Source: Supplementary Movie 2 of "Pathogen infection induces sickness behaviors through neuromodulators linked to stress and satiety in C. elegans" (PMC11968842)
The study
The authors place adult C. elegans on lawns of the pathogenic bacterium Pseudomonas aeruginosa PA14, or on the non-pathogenic food E. coli OP50, and measure feeding (pharyngeal pumping, counted from grinder movements), locomotion and survival. They compare wild-type animals with mutants in neurons and neuropeptides, including flp-13, a neuropeptide gene.

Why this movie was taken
It is an example of a flp-13 mutant on PA14, filmed under the conditions used for counting pumps from video. Supplementary Movie 1 is the matching flp-13 mutant on OP50. The text cites both movies where it discusses animals after 20 h on bacteria; the caption does not give the exposure time. Single greyscale view, with no fluorescent marker, printed clock or scale bar. The caption calls it a 20 s video; videos were slowed to one quarter speed for counting, but this file's length suggests about real-time playback (not stated).

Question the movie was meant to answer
What feeding and body movements, if any, does a flp-13 mutant on PA14 make during a 20 s observation?

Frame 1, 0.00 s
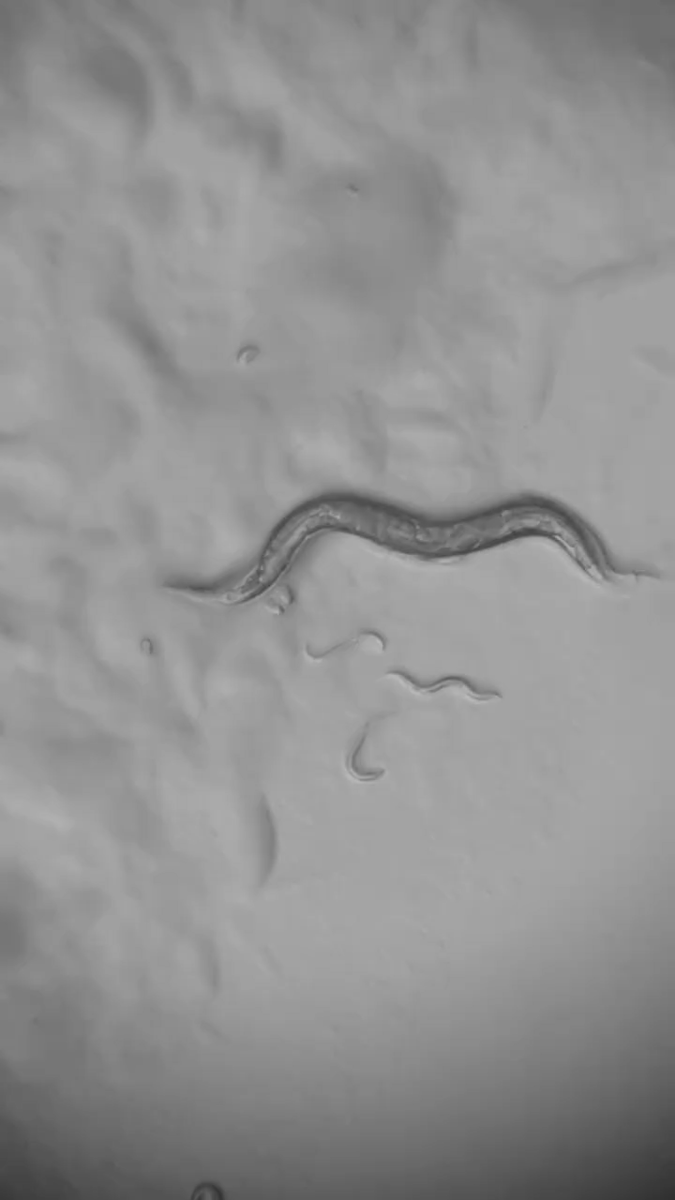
The system is an adult C. elegans flp-13 mutant on pathogenic P. aeruginosa PA14. Feeding depends on the pharynx, a muscular pump whose rhythmic contractions draw in bacteria; the grinder in its terminal bulb crushes them before they reach the intestine. Well-fed worms on good food typically pump about four to five times per second. Crawling depends on motor neurons that contract dorsal and ventral body-wall muscles in alternation, sending bends along the body. In other work, the sleep-promoting neuron ALA releases FLP-13 peptides after cellular stress, helping to suppress both feeding and movement. The movie therefore probes whether an animal lacking FLP-13 still feeds or moves on the pathogen.

The adult now holds smooth, alternating bends and a full-bodied outline, so its muscles and hydrostatic skeleton still support a crawling-type posture. That posture could belong to a crawling worm or one that has stopped mid-wave, and one frame cannot separate them. Both ends taper and the grinder is not resolved, so I cannot yet assign the head securely or judge pumping. Three much smaller worms nearby, probably young larvae, hold bent postures of their own; if they move, they offer an informal check that the scene is live, though their genotype and exposure are not stated.

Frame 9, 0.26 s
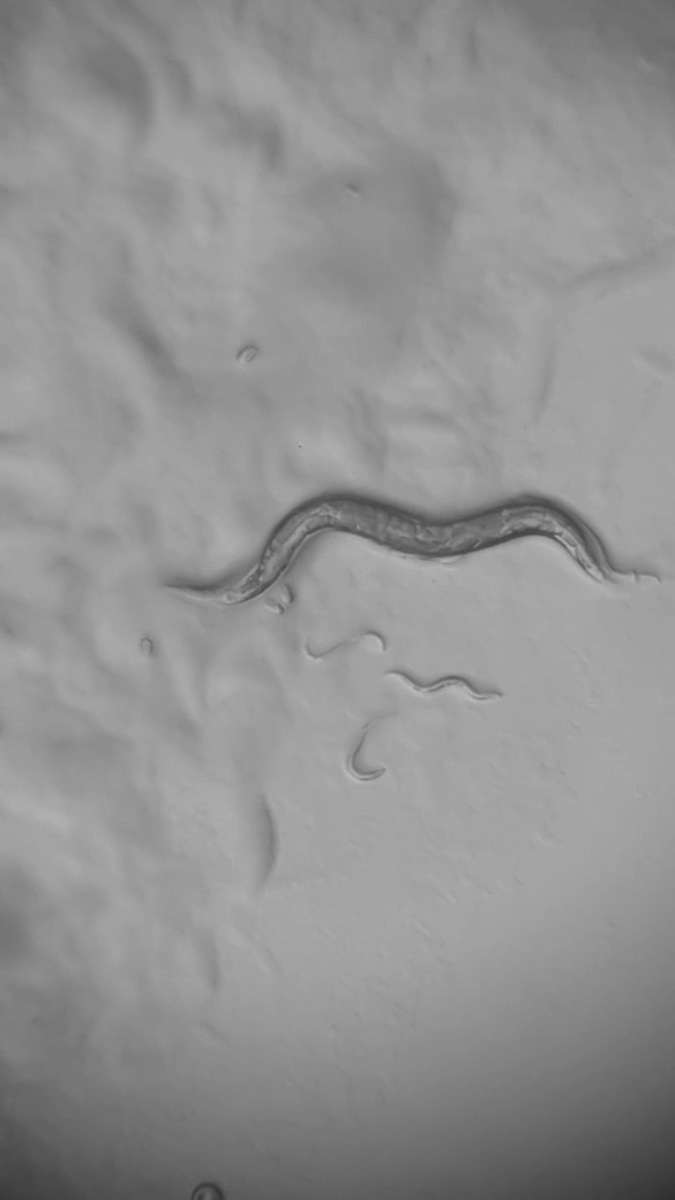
The adult does not propagate a body wave over this quarter-second: its bends, both tips and its place beside the larvae stay essentially the same. A worm crawling briskly (around 0.2 mm/s in other work) would advance about a twentieth of its body length in this time, so the steady outline argues against fast crawling. It does not exclude slow crawling or a brief pause, since worms on food often dwell. The muscles could be holding the bends at steady tone, or the body could simply be resting in the shape left by its last movement.

At a well-fed rate, the pharynx would complete only about one pump in this interval. I see no grinder movement, but the grinder is still not clearly resolved, so feeding remains unjudged. The larvae keep their postures too, so they do not yet provide the comparison I hoped for. This stillness is too short to call quiescence, paralysis or death.

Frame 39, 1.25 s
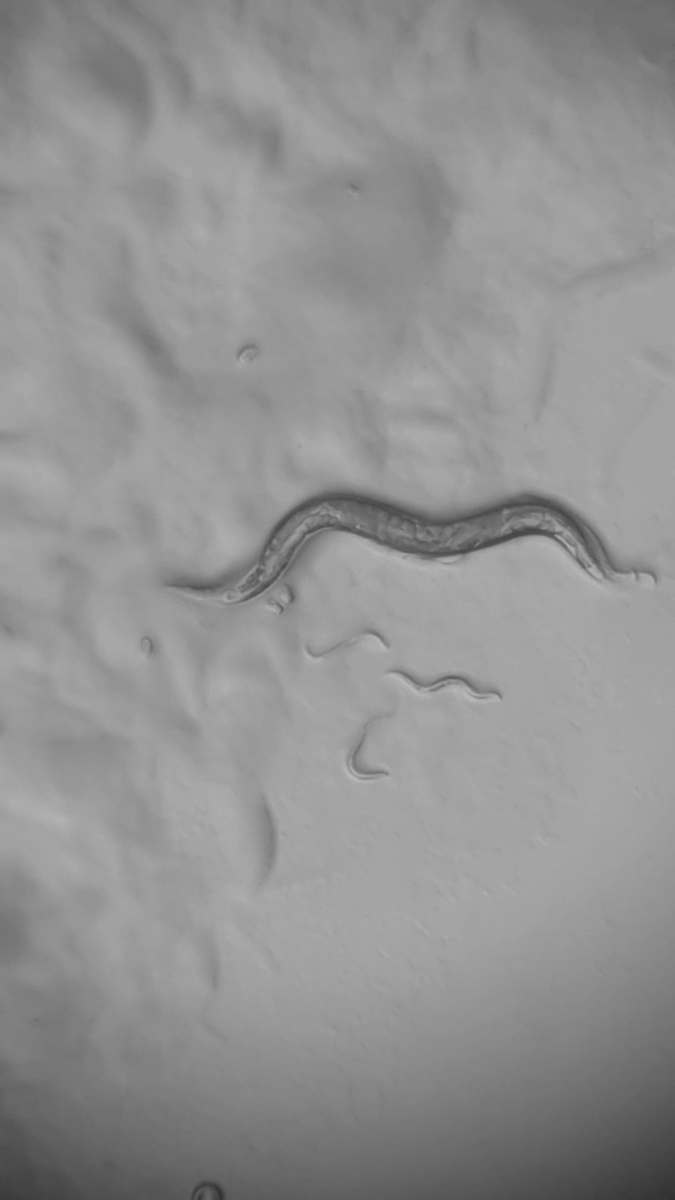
The adult stays in the same posture for another second, while two of the larvae beside it move. The lowest larva opens its tight hook, and the one nearest the adult partly straightens its curled end, mostly in the first half-second. Their midbodies barely shift, so these are mainly local bends, probably made by body-wall muscles relaxing on one side of the curl and contracting on the other. The third larva hardly changes. At one end of the adult a thin structure also moves, bending its straight tip down into a hook by 1.25 s; it may belong to the adult or to another small worm. The larvae supply the live check missing earlier: nearby worms can move, so the adult's stillness is not a frozen recording.

Brisk crawling would have carried the adult about a fifth of its length, yet no bend travels along its body. It is therefore pausing, quiescent or impaired; about a second cannot separate these. A well-fed pharynx would have pumped four or five times, but the grinder remains unresolved, so unchanged posture says nothing firm about feeding.

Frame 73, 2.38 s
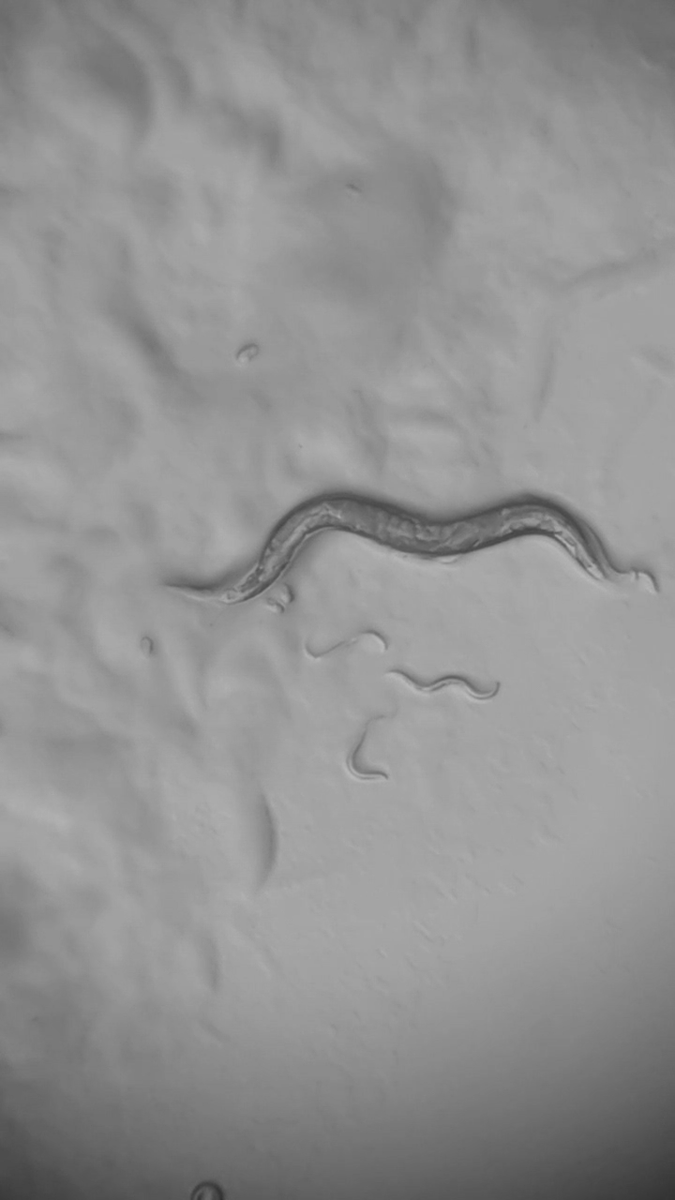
The adult still sends no crawling wave along its body: its main bends and position hold for another 1.1 s, 2.4 s in all, making brisk crawling untenable for this stretch. Its long, whip-like end could be the tail, but no pharynx is resolved at either end, so head and tail stay unassigned. At the opposite end, the fine hooked structure uncurls slightly late in the interval and reaches further beyond the adult, by about a quarter of its visible length. Lengthening without any movement of the trunk suggests a separate larva sliding along the adult rather than the adult's own tip bending, though this is still early evidence.

The third larva, nearly still before, now flexes one end upward from about 2.0 s, while its midbody stays put. The larva nearest the adult re-curls its end. Both are probably bending locally through unequal contraction of opposing body-wall muscles, without a propagated wave. The lowest larva largely keeps its posture. The grinder remains unresolved, so the adult's feeding is still unjudged, and dwelling, quiescence and impairment all remain possible.

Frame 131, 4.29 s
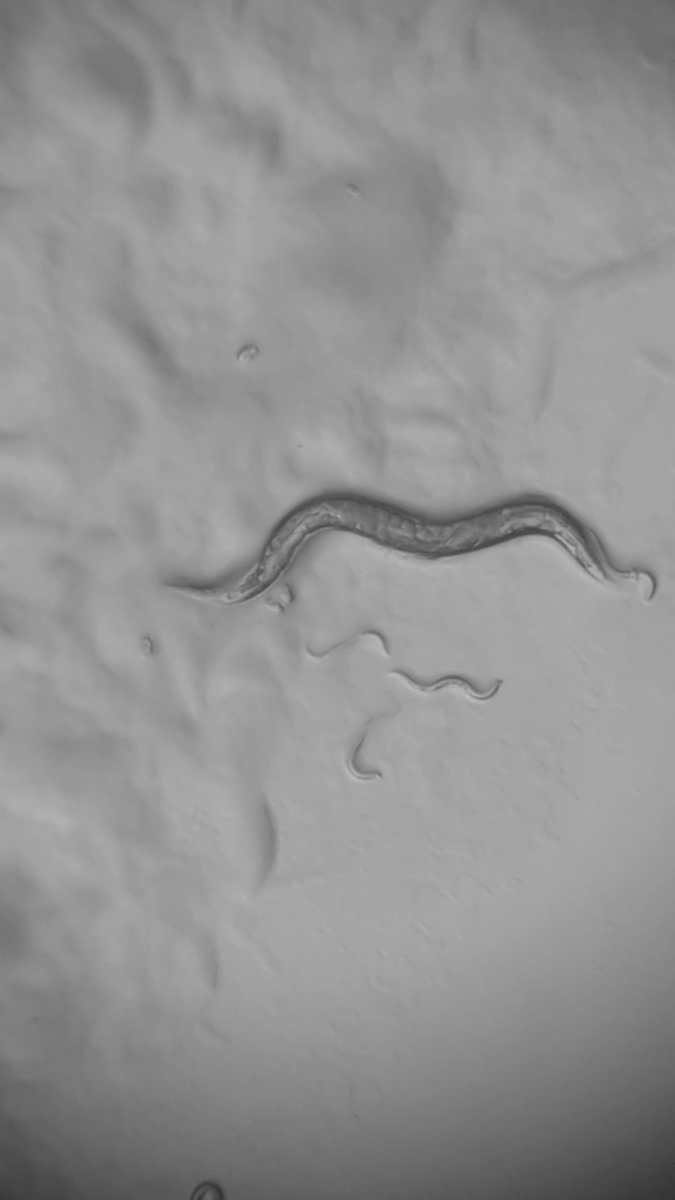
The adult remains behaviourally still along its trunk, now for 4.3 s in all: no bend travels along its body and its whip-like end stays put. Brisk crawling would have carried it over a third of a body length in these 1.9 s. A longer pause favours sustained inactivity over a momentary stop, but does not separate dwelling, quiescence and infection-related impairment.

The fine structure at the opposite end is active, rounding into a downward hook mainly after about 3.0 s. It also keeps sliding outward: its free part is now about half as long again as at 1.25 s, and the thin contour behind it, lying along the adult's edge, shifts the same way. An adult tip could not lengthen like this in front of a motionless trunk, so a separate larva is much the likelier source.

The larva nearest the adult opens its curled end into a sharper bend, and the lowest larva re-curls its end from about 3.4 s. The third larva slides a few per cent of its length toward its raised tip while its bends stay fixed in place. That is how a worm crawls, with the body following its own track, so this is probably a very slow forward creep.

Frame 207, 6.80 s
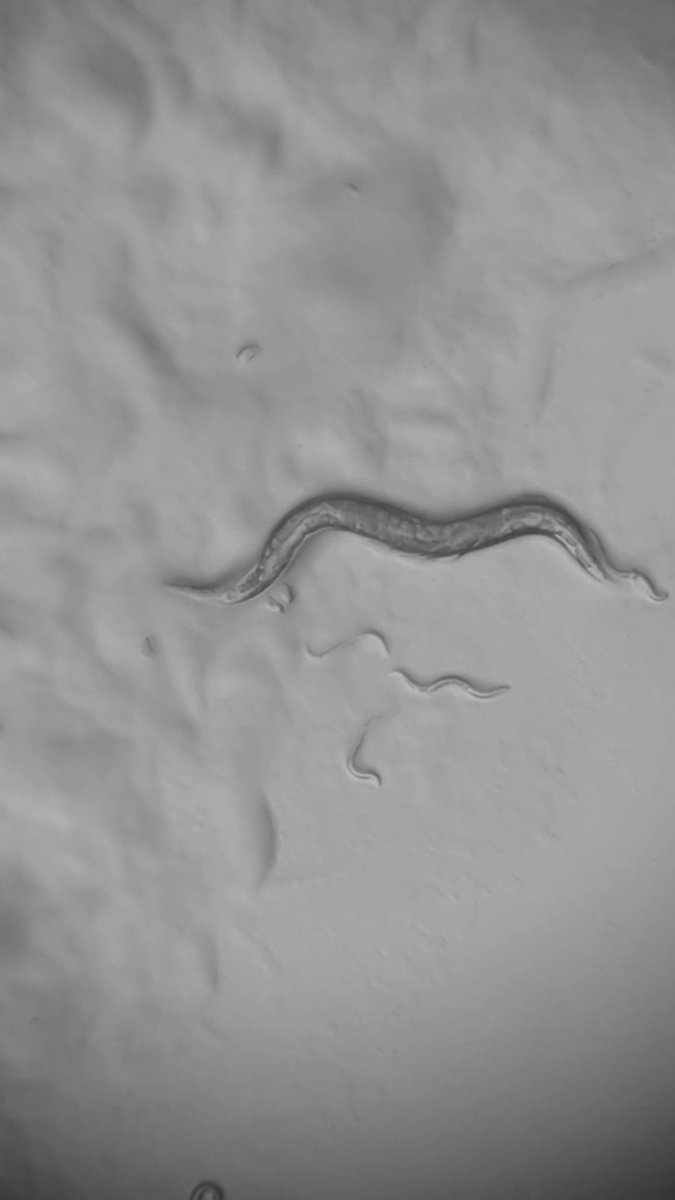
The adult remains inactive along its trunk, now for 6.8 s: its bends hold in place, although brisk crawling would have carried it about half a body length in these 2.5 s. Sustained inactivity is now the better description, but dwelling, quiescence and impairment remain unseparated.

At the end opposite the whip, the fine structure unfolds its hook steadily, then by 6.8 s turns its tip the opposite way. Reversing a bend suggests alternating contraction of opposing muscles, and its independence from the still trunk again favours a separate larva. Fine streaks along the adult's mid-body edge also shift slightly; they might be another larva or material near the vulva, and are too small to assign.

The third larva lowers its raised end mostly between 5.3 and 5.8 s. Both its ends move the same way along its fixed bends, carrying it forward slightly before it slips back by 6.8 s, so it is shuffling along its own track rather than only bending. The lowest larva turns its tip downward from about 6 s. The larva nearest the adult makes only small tip changes. With the grinder unresolved, the adult's pumping remains unjudged.

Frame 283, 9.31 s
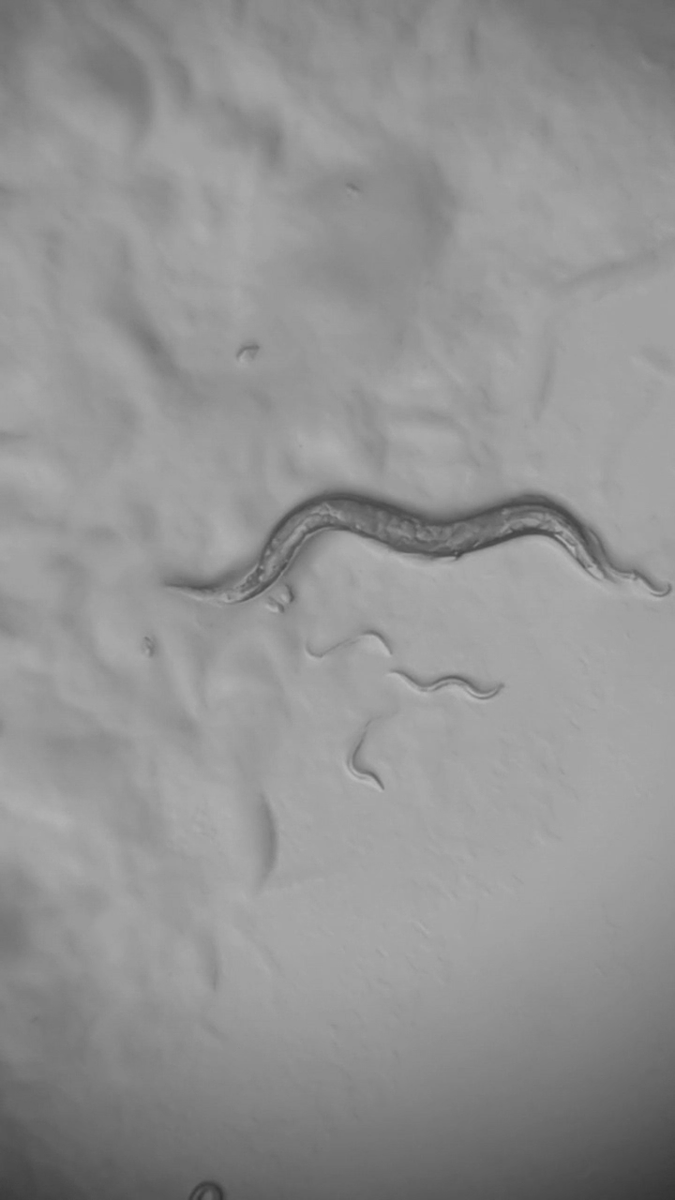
The adult's body-wall muscles still produce no crawling wave, and its trunk and whip-like end hold in place through 9.3 s, long enough for a brisk crawler to cover nearly two body lengths. This strengthens the case for sustained inactivity, but a live quiescent worm and an infection-impaired one would look alike here.

At the end opposite the whip, the fine structure curls its tip, straightens by about 8.0 s, stays nearly straight, then hooks again by 9.3 s. The lowest larva similarly opens and re-bends one end while its midbody stays put, and the third curls its tip upward from about 8.5 s. These repeated tip bends resemble larval head swings during local foraging, though the heads are not identified. The resemblance adds support for a separate larva touching the adult.

The streaks at the adult's mid-body edge shift and become a compact dark point, which could be a larva or vulval movement. Pumping remains unresolved.

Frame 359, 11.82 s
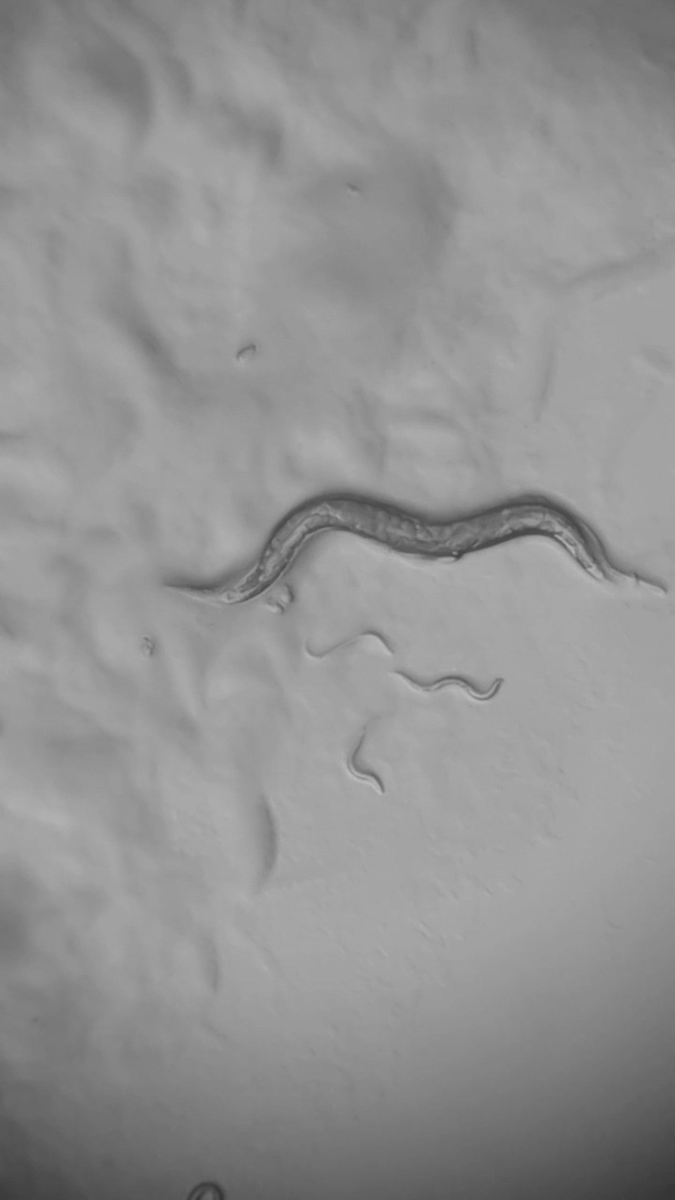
The adult's trunk remains inactive, now for 11.8 s, with no propagated bend and no shift of the whip-like end. That is a long time without travel, but dwelling, quiescence and infection-related impairment would still look alike, and the unresolved grinder leaves pumping unjudged.

At the opposite end, the fine structure opens its hook by about 10.5 s, then stays nearly straight. As it straightens, its free part draws back toward the adult and its contour along the adult's edge slips back too, so the animal is withdrawing. A body that slides out and in beside a motionless trunk is a larva in contact with the adult, not the adult's own tip.

The third larva lifts its tip into a steeper hook by about 10.1 s and largely holds it, while creeping forward a few per cent of its length. The lowest repeatedly bends and opens its tip. These small animals, about a quarter of the adult's length, are probably L1s, perhaps its progeny.

The compact point at the adult's mid-body edge persists, near where the vulva should be. Vulval tissue, a larva there or adhering material all remain possible.

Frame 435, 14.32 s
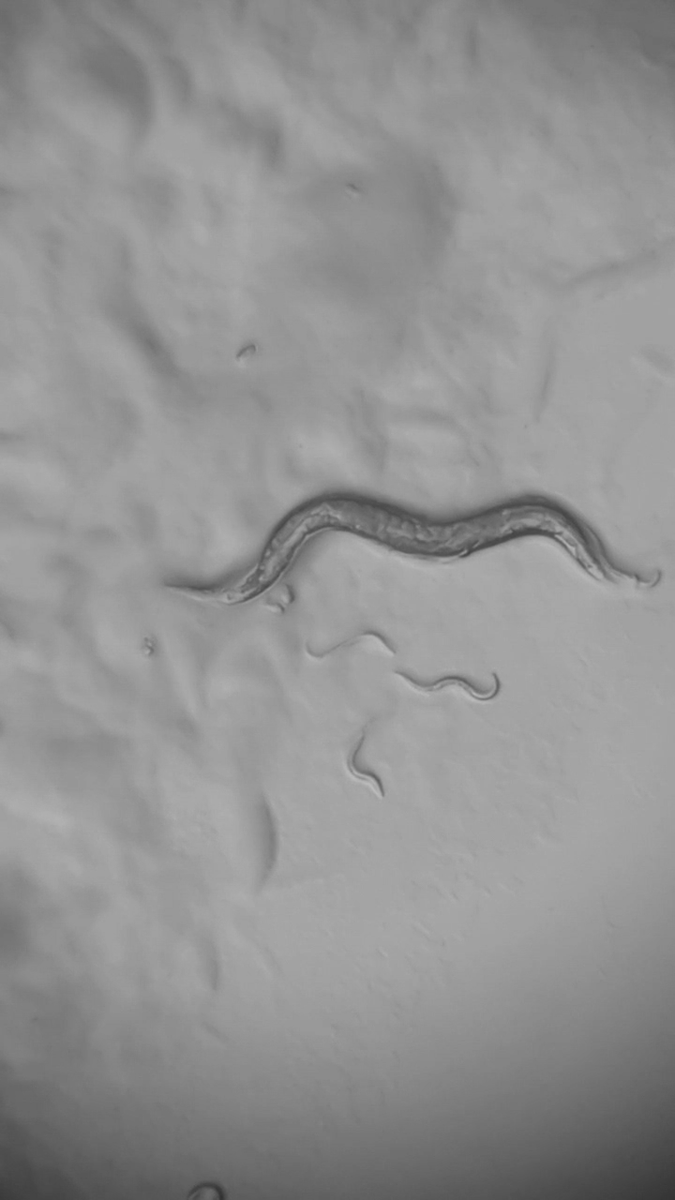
The adult's trunk muscles still launch no crawling wave: bends and whip-like end hold through 14.3 s, when a brisk crawler would have covered nearly three body lengths. The extra time adds to the evidence for sustained inactivity, but not for its cause.

At the end opposite the whip, the larva-like structure stays nearly straight until about 12.2 s, still withdrawing, then curls its tip upward and begins to extend again by 14.3 s. The third larva relaxes its raised tip by about 13.1 s and snaps it into a rounder hook by 13.5 s, which it keeps, while its body creeps slightly further forward along fixed bends. The lowest larva curls its tip inward, then opens it again from 13.5 s. Since about 4 s its front has lengthened ahead of its bend while its rear has shortened behind it, so it too is probably crawling forward, by roughly a tenth of its length. Tip swings with this slow advance fit foraging larvae.

The dark point near the presumed vulva changes shape repeatedly, which makes passive adhering material less likely than a larva or vulval movement. Pumping remains unresolved.

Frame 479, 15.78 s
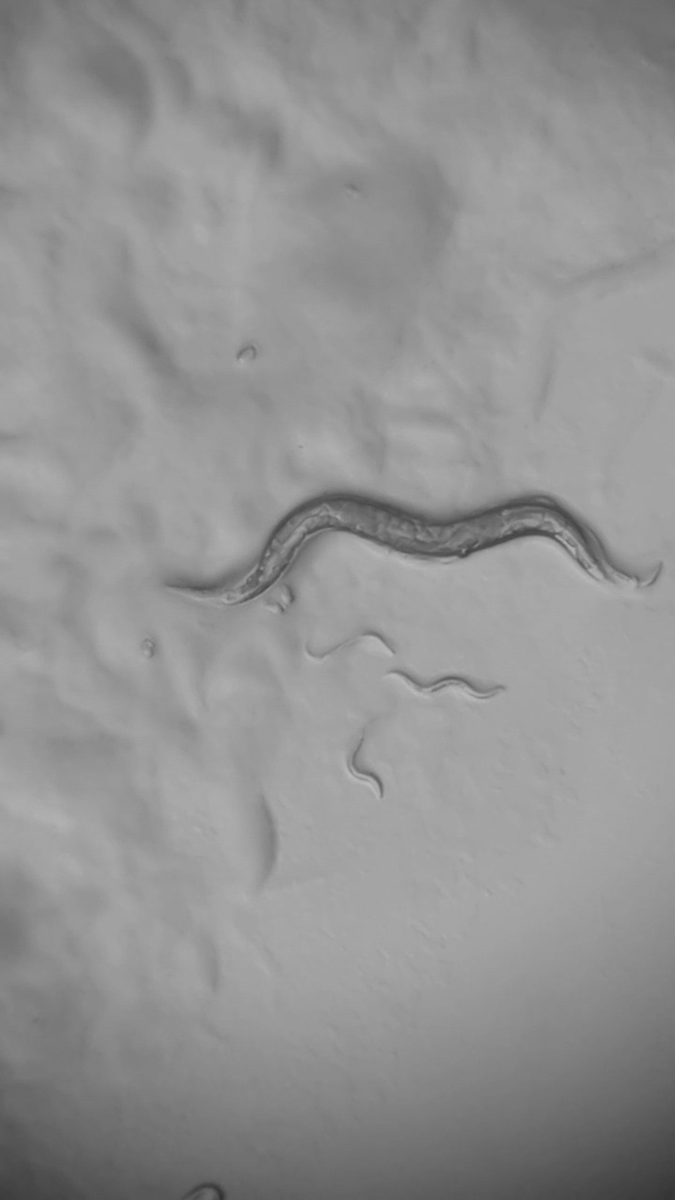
The adult's body-wall muscles remain quiet as a locomotor system, with trunk and whip-like end unchanged through 15.8 s. This extends the inactivity without revealing whether the worm is dwelling, quiescent or impaired by infection.

The third larva makes the largest movement: it reverses. It holds its round hook until about 14.8 s, then unrolls it to a nearly straight tip by 15.8 s while its other end pushes outward by several per cent of its length. Its bends stay where they are, but the tissue inside them slides backward by about 7% of body length from about 15.1 s. A crawling worm keeps its bends fixed to the surface while its body follows the track, so this is a short backward crawl, powered by body-wall muscle along the whole animal and not only at the tip.

The structure at the adult's end opposite the whip loosens its hook into a more open upward bend and extends further out, again independently of the trunk. The other two larvae make only small tip changes. The point near the presumed vulva persists with only slight shape changes, and pumping remains unresolved.

